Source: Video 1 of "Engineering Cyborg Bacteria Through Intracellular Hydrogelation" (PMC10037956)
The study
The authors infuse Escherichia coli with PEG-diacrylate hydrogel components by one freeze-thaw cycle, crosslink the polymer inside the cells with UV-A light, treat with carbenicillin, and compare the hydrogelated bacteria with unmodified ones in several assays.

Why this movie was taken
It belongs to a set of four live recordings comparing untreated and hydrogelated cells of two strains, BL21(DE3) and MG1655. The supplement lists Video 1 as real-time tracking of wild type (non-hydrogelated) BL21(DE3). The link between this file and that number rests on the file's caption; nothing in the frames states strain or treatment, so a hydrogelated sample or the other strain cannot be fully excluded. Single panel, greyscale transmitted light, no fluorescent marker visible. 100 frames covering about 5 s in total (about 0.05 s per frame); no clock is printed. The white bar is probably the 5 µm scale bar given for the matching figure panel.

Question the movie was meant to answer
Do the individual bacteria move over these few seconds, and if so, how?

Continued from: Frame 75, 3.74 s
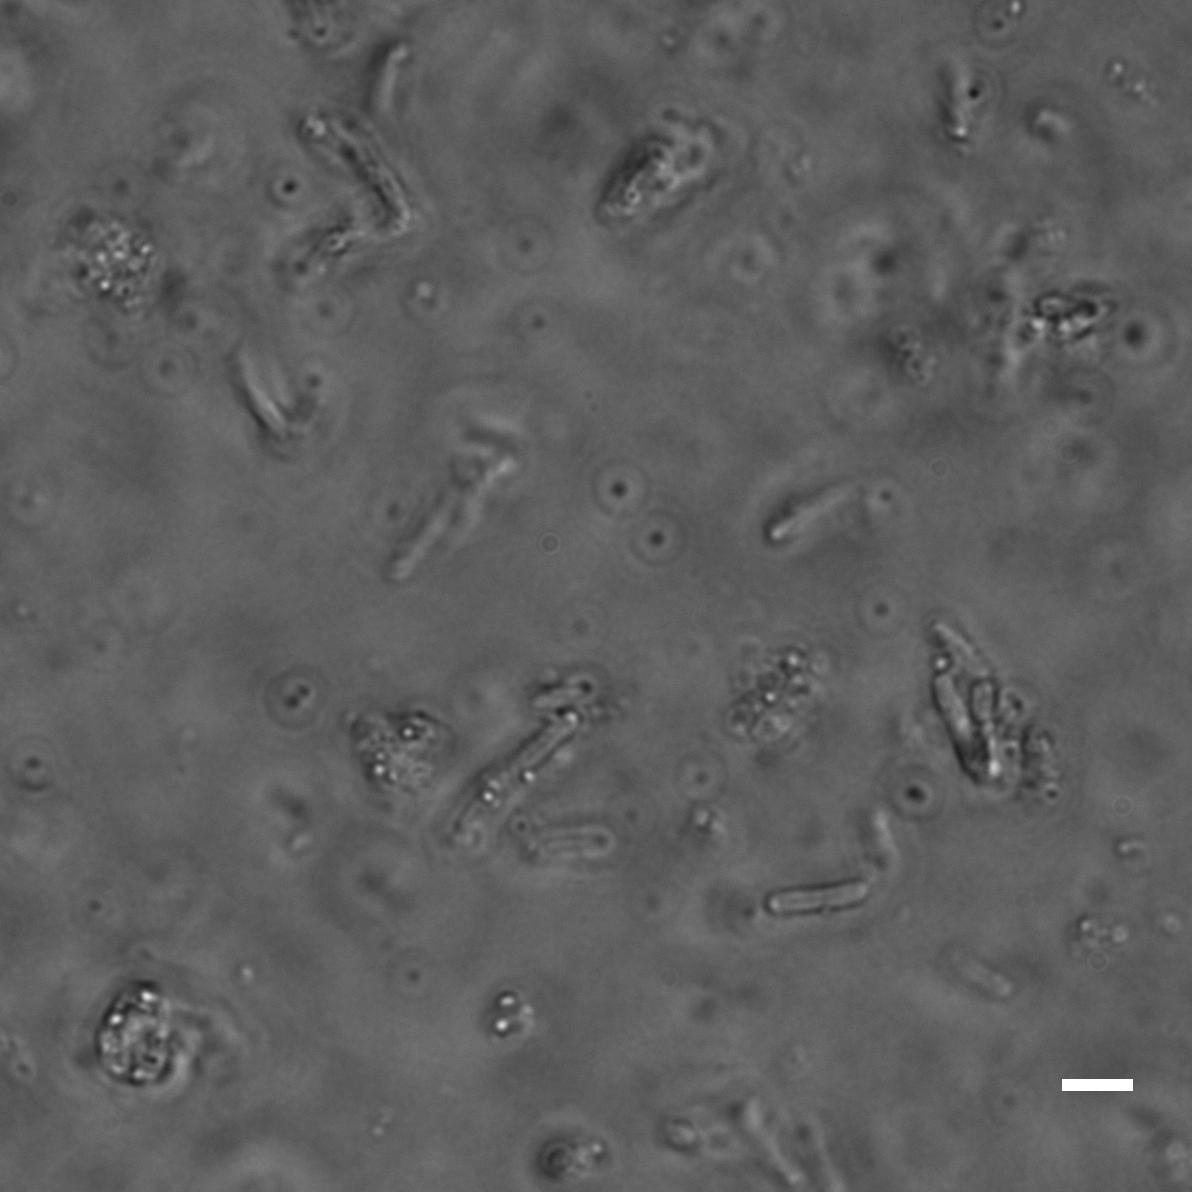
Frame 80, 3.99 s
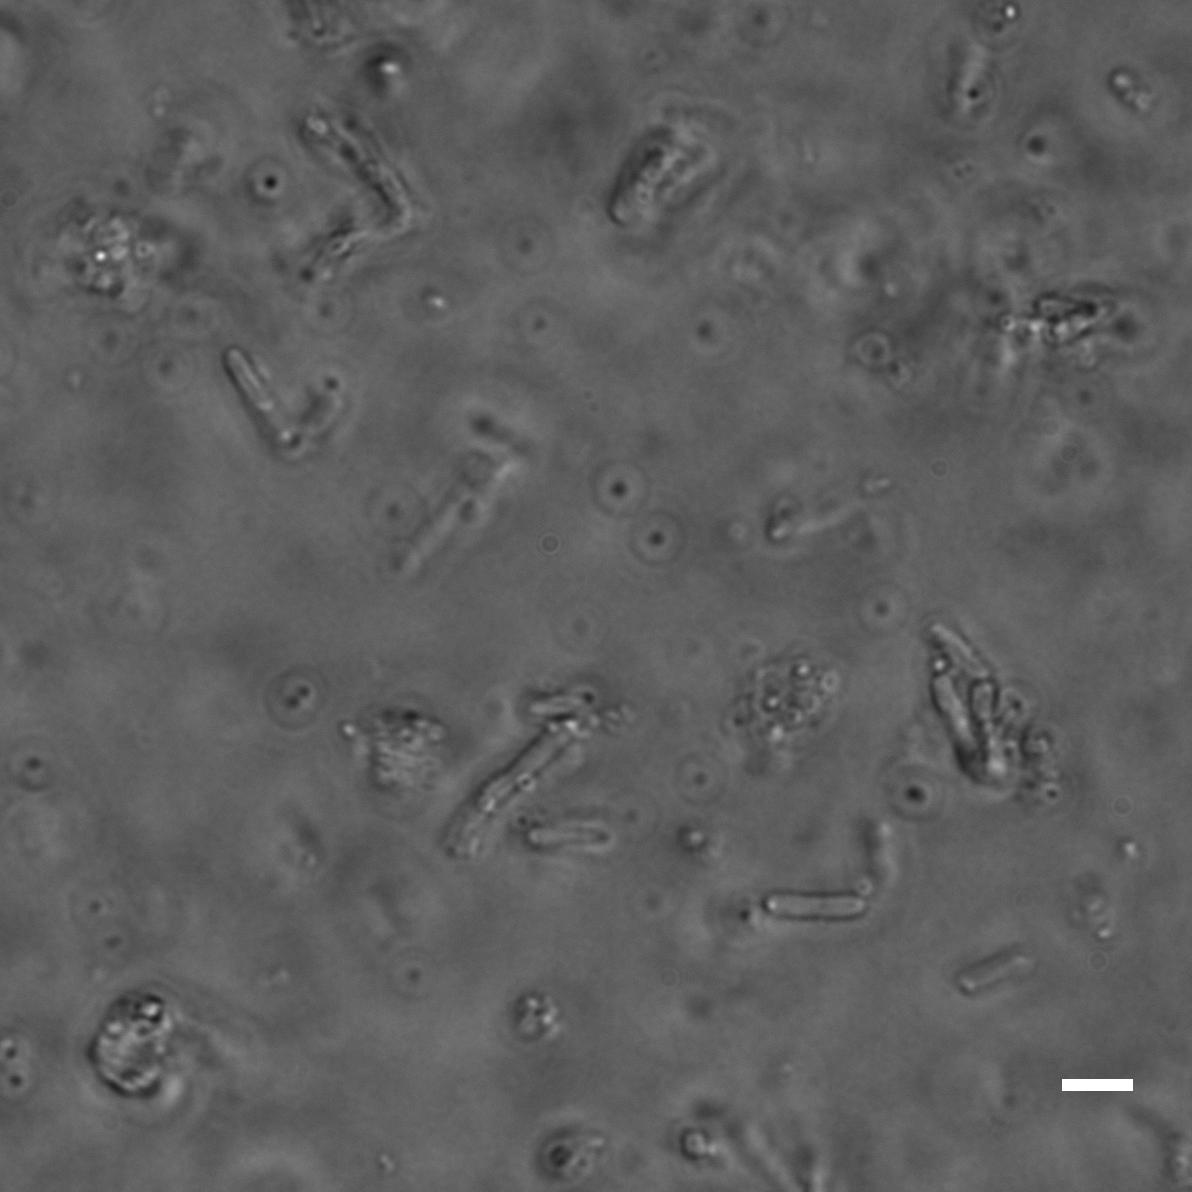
The free cells are still being rolled through three dimensions without swimming. The short rod below the V-shaped pair turns about 50-60°, passing through horizontal while blurred in the first two frames, then sharpening as it leans onto the opposite diagonal. Its centre shifts only about 1 µm, so it pivots rather than runs. The rod at the top edge, which had slipped lengthwise and come back, now shortens progressively to a round profile beside the kinked chain, probably tipping end-on.

The long rod at left levels into focus with little travel, and the small rod beside it leans away while their lower poles lie close together. Their continued proximity weakens my earlier idea that they were only passing; a loose polar contact is possible, though overlap in depth could mimic it.

In the V-shaped pair, the longer cell turns about 10° to horizontal and the poles come close again, so the earlier gap was probably not lasting separation. The kinked chain's lower arm refocuses while its upper arm stays put, supporting a flexible join. Random driving still fits best, though the turning speed remains unexplained.

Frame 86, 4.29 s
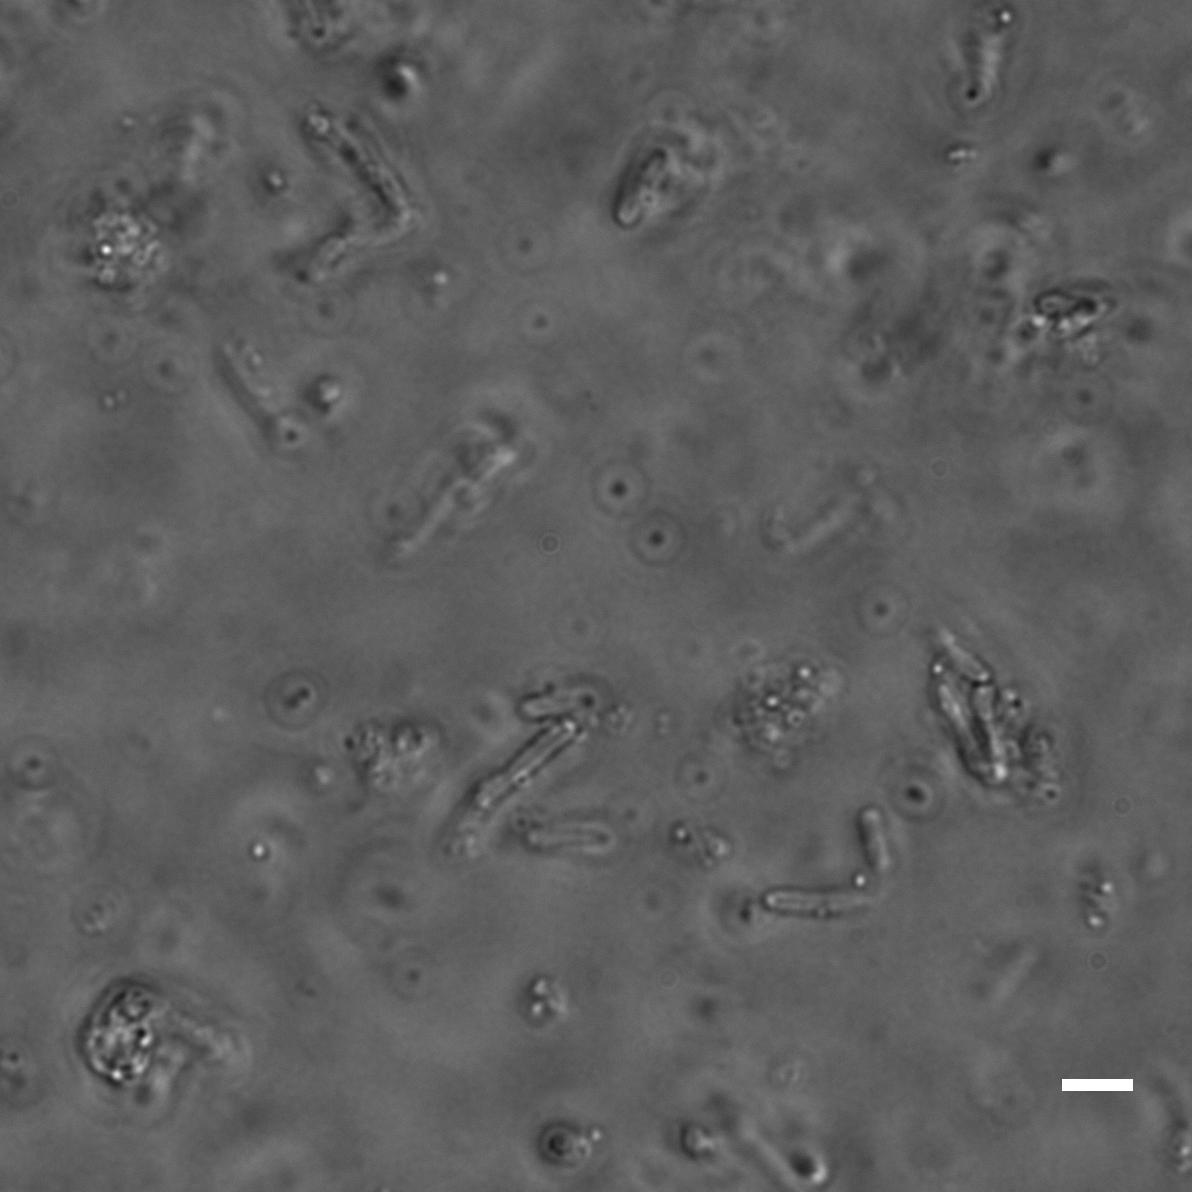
The free cells are still being tipped in three dimensions, and none makes a run. The small rod beside the long rod at left shows this best: it blurs, swings through vertical onto the opposite diagonal, then shortens over the last three frames to a round, end-on profile, its centre moving only about 1 µm. A clear gap opens beside the long rod midway, so the polar contact I suggested last time now looks less likely. The long rod defocuses almost in place.

The short rod below the V-shaped pair steepens, swings back, then steepens again as it fades, with little net travel. Such reversals favour random driving over flagellar thrust, although their speed remains unexplained.

In the V-shaped pair, the shorter cell levels into focus while the longer cell's near end blurs; their poles stay close. In the chain below the central one, the lower cell blurs while its upper neighbour stays sharp, probably because they tilt differently about a compliant junction.

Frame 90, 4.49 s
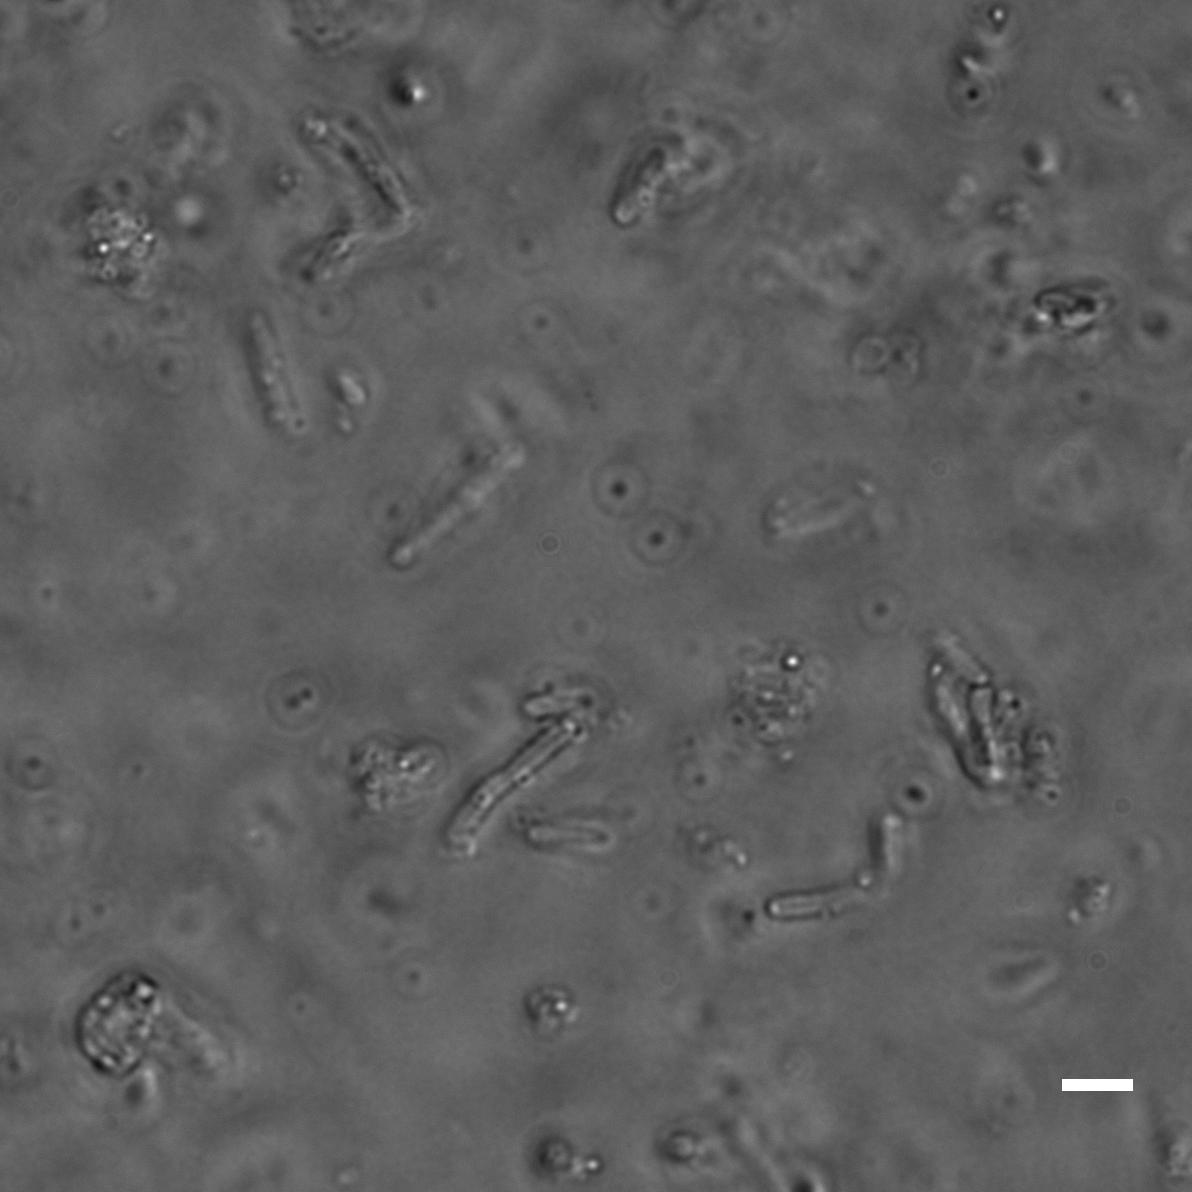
The free cells are still being tipped and turned in three dimensions, without a run. The short rod below the V-shaped pair first steepens, contracts to a compact oval, then lengthens again nearly horizontal with its centre only about 1 µm away, so it probably passed close to end-on. The second upper-right rod shortens to a round shadow, probably tipping end-on. The small rod beside the long rod at left stays nearly end-on until the last frame, when it lies over as a short oblique rod. The long rod steepens by about 20°, its lower pole sharpening before its upper, as it levels into focus. Its centre moves about 2 µm, spread over the interval and on balance across its axis, unlike lengthwise flagellar thrust.

In the V-shaped pair, the shorter cell swings about 20° to upright while the longer turns about 10°, yet their poles stay close on either side of the small granule, consistent with a compliant contact. The chain below the central one regains focus in its lower cell, so that tilt was reversible. Passive driving still fits best; the fast turning remains unexplained.

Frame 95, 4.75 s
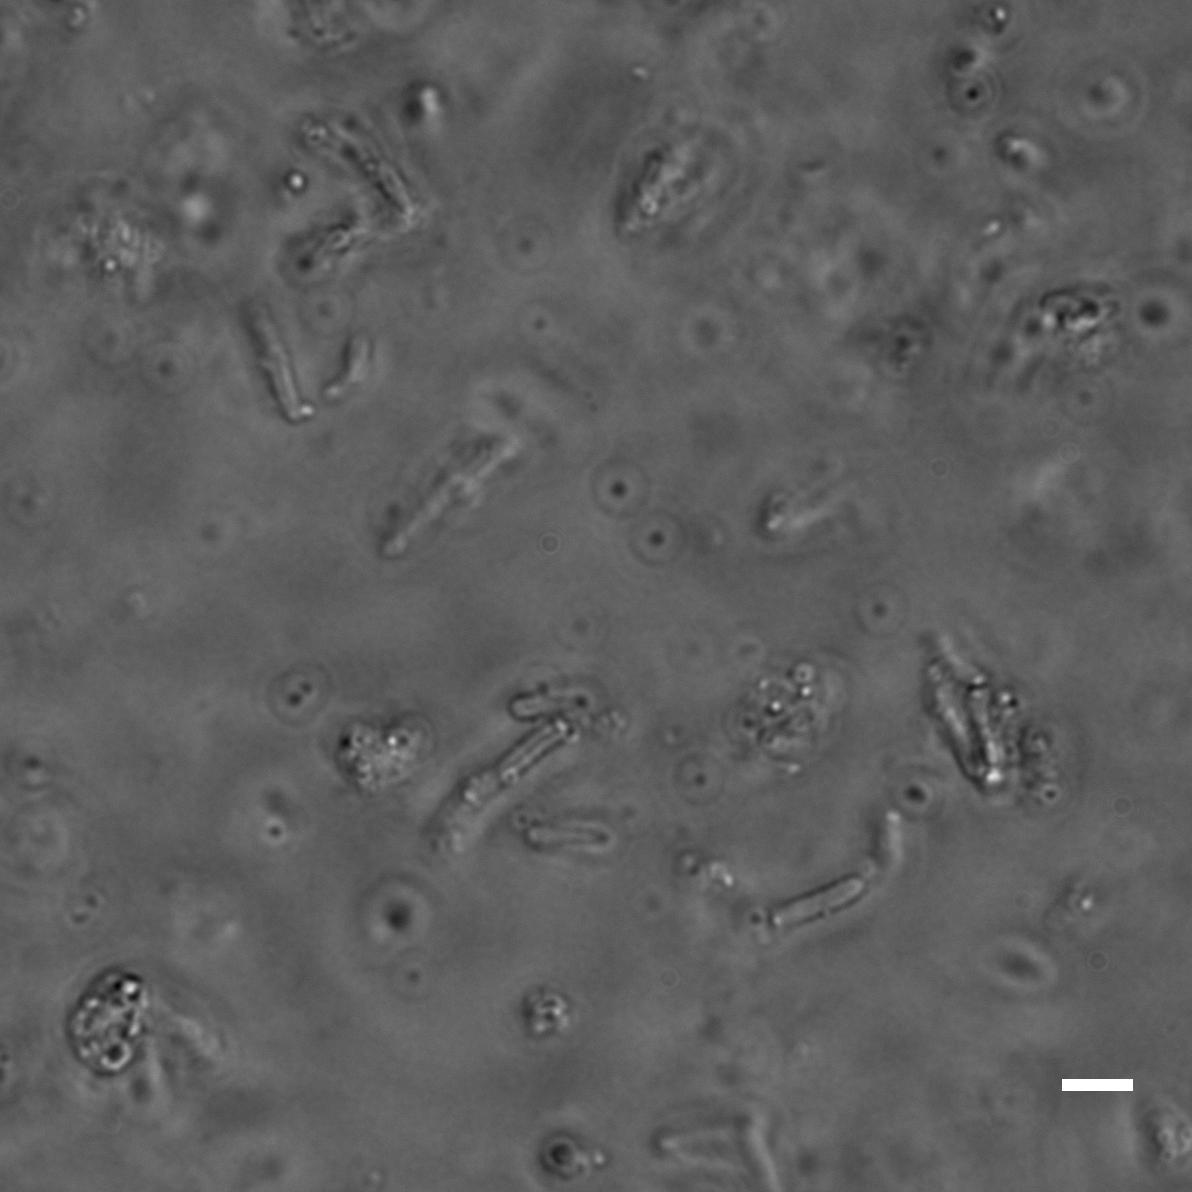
The free cells are still being tipped and turned in three dimensions, and none makes a sustained run. In the bottom group, a rod seen nearly end-on as an oval gradually lengthens toward horizontal as it levels. The short rod below the V-shaped pair does the reverse: it foreshortens to an oval, then leans onto the opposite diagonal with little travel. The small rod beside the long rod at left also passes through vertical, mostly in the last two frames.

In the V-shaped pair, the longer cell steepens by about 15° and sharpens along its length, yet its near pole stays beside its partner, consistent with a compliant contact. In the chain below the central one, the lower cell blurs midway through the interval while the upper stays sharp, so they probably tilt differently about their junction.

So far the cells move, but probably passively. The movie cannot exclude weak flagellar activity or local flow, and the turning speed remains unexplained.

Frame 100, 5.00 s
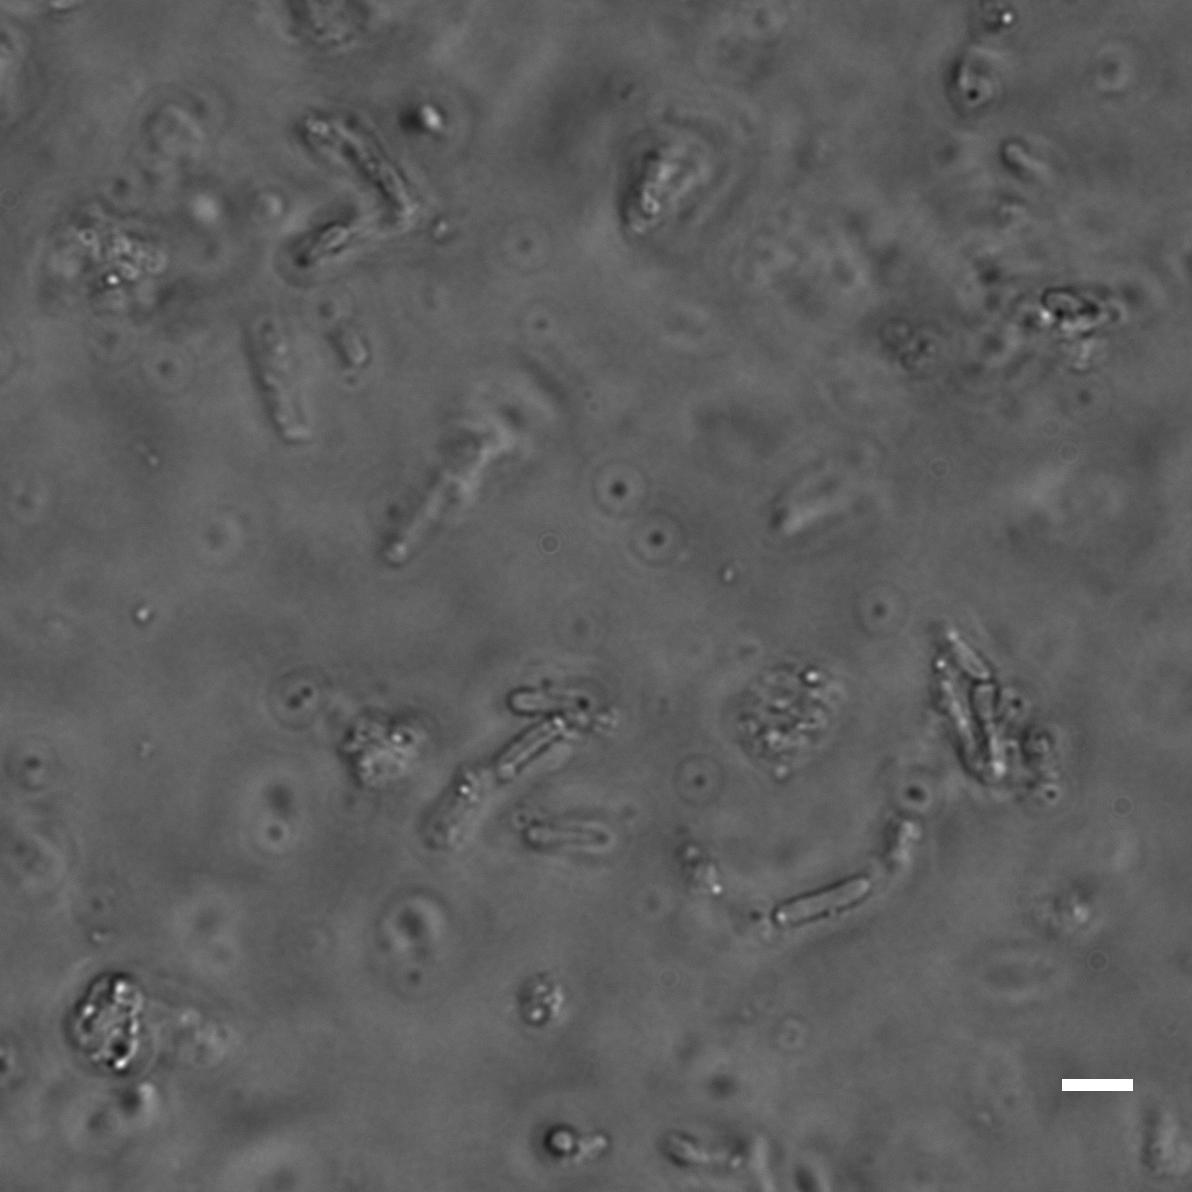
By the last frame the free cells are still being tipped and turned, and no cell has made a run. The small rod beside the long rod at left swings through vertical onto the opposite diagonal, foreshortening as it goes, while its centre moves only about 1 µm. The short rod below the V-shaped pair lengthens to near-horizontal in the first frame, then fades out of focus almost in place.

In the chain below the central one, the lower cell steepens and shifts aside within two frames while its upper neighbour barely turns. A sharp bend with a narrow gap now lies between them, favouring separate cells held by a compliant polar contact over one continuous filament, although tilt could create the gap. The V-shaped pair has opened to about 130°, from about 50° at the start.

Over 5 s, then, the cells move as passive Brownian particles should. The long rod's mean-square displacement grows in proportion to time, about 1.6 times faster along its axis than across it, and successive steps along the axis are uncorrelated, so nothing pushes it persistently. Its travel and turning both exceed expectation several-fold, which points to the stated scale or timing rather than to flagella. Passive motion cannot show whether the cells are alive, and this movie alone cannot show what hydrogelation changes.

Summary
*E. coli* swims when rotary motors turn its flagella. A rod without flagella moves only as water collisions or flow push it, and these free cells behaved that way, repeatedly turning, tilting through focus and reversing, while fixed specks stayed put. The long rod at left shifted about 4-5 µm by 1.21 s, partly along its axis. It then pivoted within about 3 µm, passing through vertical near 2.05 s. The short rod below the V-shaped pair wandered farther, about 8 µm in irregular steps from 0.25 to 4.2 s; it lay oblique at 1.21 s, stood nearly end-on at 2.47 s and lay oblique again by 2.98 s. The rod at the top edge slipped lengthwise by 2.98 s, drifted back by about 3.6 s and stood end-on from about 4 s.

Linked cells flexed at their poles: the central chain alternated between aligned and offset, the V-shaped pair opened from about 50° to 130°, and the chain below the central one bent sharply by 5.00 s. The kinked chain's upper arm stayed put, probably on glass. The top-centre clump also turned. No growth or completed division was visible.

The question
The movie largely answers this. Individual bacteria clearly move, but none makes a sustained run. The long rod's mean-square displacement grows in proportion to time, 1.6 times faster along its axis than across it, with no memory between successive axial steps. That is what passive Brownian motion of a rod predicts, and it fits BL21(DE3), since B strains lack the flagellar genes fliY-R (PMC3446290). However, the paper's recording of unmodified MG1655 also shows no swimmer, so the absence of swimming does not identify the strain. Slow or brief flagellar activity in an untracked cell cannot be excluded. Passive motion does not show viability, and this movie alone cannot reveal hydrogelation's effect.

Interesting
1. Rods appear nearly 2 µm wide and 5-8 µm long, and the long rod travels and turns roughly tenfold too fast for that size. A cell about 3.6 µm long and 0.9 µm wide would show both rates, which would make the bar close to 2.2 µm; a true frame interval near 0.5 s could also explain the rates. MG1655 rods under an identical bar also look about 2 µm wide, which favours the scale, although halos widen cells. Moderate confidence. Check the pixel size and timestamps, and track beads of known size.

2. Cells in the central chain slide and bend while staying close (2.22-2.98 s), and a small bright granule sits between the poles of the V-shaped pair through most of the movie. Poles may adhere through debris, or sisters may remain tethered after incomplete separation. Moderate confidence in a flexible contact, low in its cause. Membrane and wall dyes, photobleaching of cytoplasmic GFP, and imaging in depth would test continuity.

3. A compact spot marks the lower pole of the central chain through most of the movie and switches from dark to bright near 2.75 s as the cell tilts; other rods show similar polar spots. Focus-dependent reversal suggests a small refractile body, such as a polar protein aggregate or attached debris, or lensing by the curved pole. Low confidence. An IbpA-fluorescent protein fusion, which labels aggregates, with focal stacks would distinguish these.

